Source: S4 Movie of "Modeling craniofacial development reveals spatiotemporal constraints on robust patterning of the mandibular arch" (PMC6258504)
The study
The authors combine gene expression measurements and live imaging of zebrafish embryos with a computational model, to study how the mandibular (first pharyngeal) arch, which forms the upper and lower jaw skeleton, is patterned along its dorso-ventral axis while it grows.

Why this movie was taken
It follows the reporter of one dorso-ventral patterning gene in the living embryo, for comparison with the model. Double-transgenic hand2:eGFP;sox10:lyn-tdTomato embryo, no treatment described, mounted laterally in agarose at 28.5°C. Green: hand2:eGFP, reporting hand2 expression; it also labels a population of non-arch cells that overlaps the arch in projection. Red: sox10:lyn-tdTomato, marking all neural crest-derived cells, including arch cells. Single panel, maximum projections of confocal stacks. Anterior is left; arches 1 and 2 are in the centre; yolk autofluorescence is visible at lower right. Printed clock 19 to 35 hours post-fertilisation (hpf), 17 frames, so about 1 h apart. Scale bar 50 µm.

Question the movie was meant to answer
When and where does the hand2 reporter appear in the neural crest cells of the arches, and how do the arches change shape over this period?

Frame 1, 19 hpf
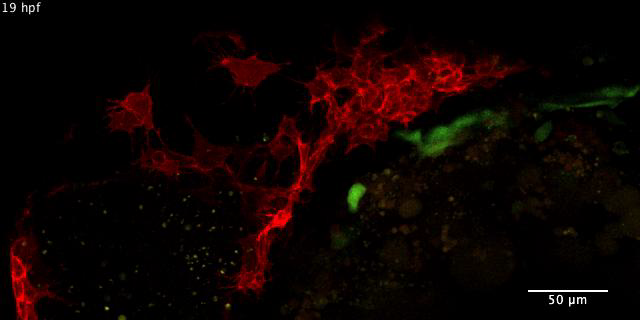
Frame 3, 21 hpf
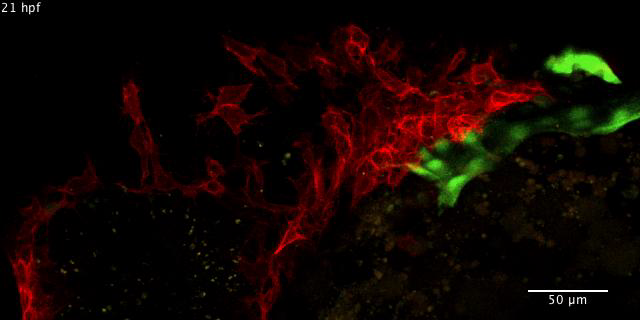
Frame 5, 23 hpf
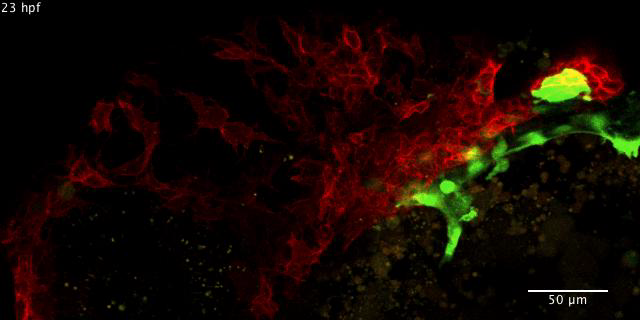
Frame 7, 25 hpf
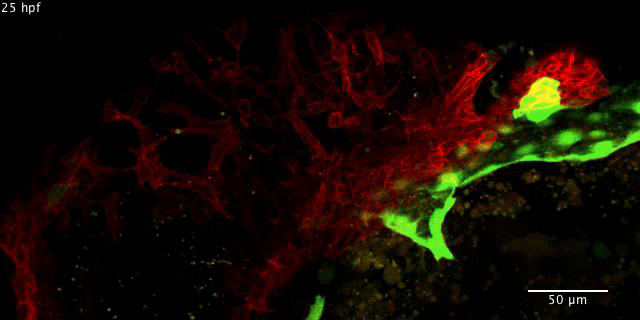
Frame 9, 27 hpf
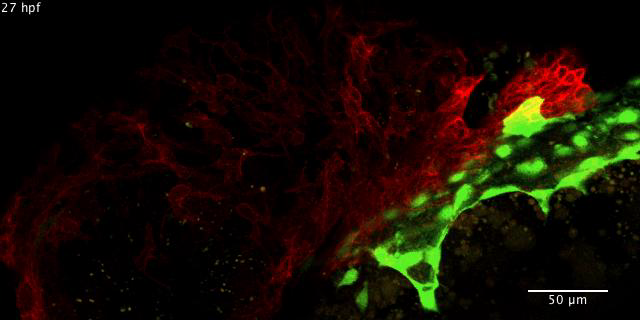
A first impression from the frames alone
A compact hand2-reporter group appears early, is enclosed by crest, then leaves the arch interior and elongates along its ventral border. Frames: the group is absent at 19 hpf, visible at 20 hpf and the brightest structure by 21 hpf, before tdTomato cells surround it at 22-23 hpf. It overlaps arch 2 crest until 27 hpf, draws its dorsal lobe down through a narrowing point at 28-30 hpf, and becomes a smooth spindle under the first cleft by 31 hpf. It stays cohesive with a sharp edge, unlike the spreading sheet. Inference: a mesodermal core of arch 2, a vessel or muscle precursor, or pharyngeal endoderm. Retraction of the lobe may be active exit from the arch or displacement by packing crest. The background mentions non-arch eGFP cells but not this separate group or its shape change.

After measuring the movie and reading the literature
Bright hand2 cell cluster shifts beneath second arch
In one zebrafish embryo, a compact and very bright group of hand2-reporter cells first overlaps the second jaw-forming arch in the flattened image and, over about ten hours, shifts down and flattens along the arch's lower edge; whether it was truly inside the arch, and what the cells are, was not tested.

What decides the meaning of this finding could not be tested: the movie is a maximum projection of one embryo with no mesoderm marker. The claim kept is about one group in one of one hand2 movies.

Beside arch 2 lies a compact cell group much brighter in the hand2 reporter than its neighbours at 21-24 hpf. It is distinct from the ventral sheet and can be followed from 20 to 35 hpf. Measured against the ventral edge of arch 2 crest, its top falls from about 25 to 4 um above the edge, and its bottom from about 4 um above (24 hpf) to 10 um below. Crest height is 36-40 um at 24-32 hpf. The shift is gradual from about 26 hpf, fastest at 29-30, and accompanied by flattening; lengthening is small.

Several measurements weaken the reading. Overlap with crest falls from 0.75 to 0.20 at the main threshold, but to only 0.44 at a lower one, while the whole red channel dims. Crest height is lower at 23 and 33-35 hpf, and the reference edge depends on red intensity. The group is saturated, so its edge and cell number are unknown.

The proposed enclosure by crest at 22-23 hpf is not supported. In fixed embryos arch 2 crest is visible from 15-16 hpf, whereas the live crest reporter appears in arch 2 only at about 21-23 hpf in both live movies. Reporter lag or imaging depth would explain the order seen.

Identity is inferred. Focal hand2 mRNA sits at arch 2 in 4 of 6 panels at 17-19 hpf, with a clear gap in the crest marker in one. One single slice at 30 hpf shows a bright spot without visible crest outline under arch 2. Against this, in two panels the mRNA spot is already at the ventral edge, and at 20 hpf none of two shows a compact spot. I favour arch 2 mesoderm at about 65%. A fate in outflow tract or vessels fits published statements about arch 2 mesoderm and arch-housed progenitors but is a guess here. Very bright crest, endoderm and a detached part of the sheet remain possible, as does an apparent exit caused by projection (about 40%). Active movement and passive displacement cannot be told apart.

The source prints the group in five panels of Fig 3, unlabelled, and mentions non-arch cells in general. The nearest paper opened is PMC5962599; the likeliest earlier description could not be opened. What is left as new is a time course of one group: a modest new view of a known kind of population.

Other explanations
A. Where the group is (independent of identity). Apparent exit is a projection effect, the group always lying medial or lateral to crest while the embryo turns or the arch reshapes: about 40%. For: maximum projection, tissue drifting left, mRNA spot already ventral in I and J. Against: shift is progressive over about 10 h, with crest height 36-40 um at 24-32 hpf. Not excluded.
B. What the group is.
1. Branchiomeric muscle core of arch 2 (within the 65% mesoderm reading): about 20%. For: crest-surrounded core is the classic site. Against: a muscle core would be expected to stay along the arch (inference).
2. Crest with very high hand2: about 12%. For: large red overlap at 23-25 hpf, and hand2-positive crest arises beside it from about 29 hpf. Against: dlx2a gap (1 panel), ventral part without red above bleed-through. Saturation prevents exclusion.
3. Pharyngeal endoderm or pouch: about 10%. Against: hand2 is not a usual endoderm marker (established knowledge); the group is beside arch 2, not in the first cleft.
4. Detached part of the lateral-plate/pericardial sheet: about 8%. For: hand2:EGFP marks such sheets. Against: separate and far brighter at 20-24 hpf.
C. Mechanism. Active movement versus displacement by growing crest: untested.

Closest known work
Nearest opened: PMC5962599 (passages). It states, citing earlier work, that the proximal bulbus arteriosus arises from nkx2.5-reporter arch 2 mesoderm. Same: arch 2 mesoderm with a ventral destination. Left as new: a time course of a hand2-reporter group against arch 2 crest in one embryo.
PMC7847271 (opened): nkx2.5+ artery progenitor clusters in arches 3-6; common progenitors housed in the arches. Differs in arch, stage and reporter.
PMC8967825 (opened): hand2:EGFP imaging of lateral plate and mesothelium; bears on the sheet, not an arch 2 group in the passages read.
PMC2634972 (opened): in chick arch 1, crest penetrates the muscle core; different species and arch.
PMC3691169 (opened): hand2 in ventral arch crest and outgrowth.
PMC13195751, PMC10214844, PMC6538190, PMC6377147, PMC5125711 (opened): cardiac or thyroid context, no match in the passages found.
PMC5769620 (outflow progenitors; likely closest) and PMC3585667: tried, not in the open collection, so an earlier description is not ruled out.

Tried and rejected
Frame drift as sole cause: rejected, since position is measured against arch 2 crest, though turning in depth is not excluded. Red bleed-through as cause of overlap: corrected, control 0.00-0.13. Overlap loss as proof of exit: not kept, because it weakens at threshold 20 (0.44 at 35 hpf) and overall red dims. 'Appears before crest arrives': rejected as a real order of events from dlx2a at 15-19 hpf. Crest heights on the 35-degree axis from 31 hpf: unreliable, not used. Segmentation at threshold 150: merges with neighbours at 35 hpf. Cell number and internal membranes: not resolvable. Earlier citation of panel Q as a clear focal spot: withdrawn; it is faint.

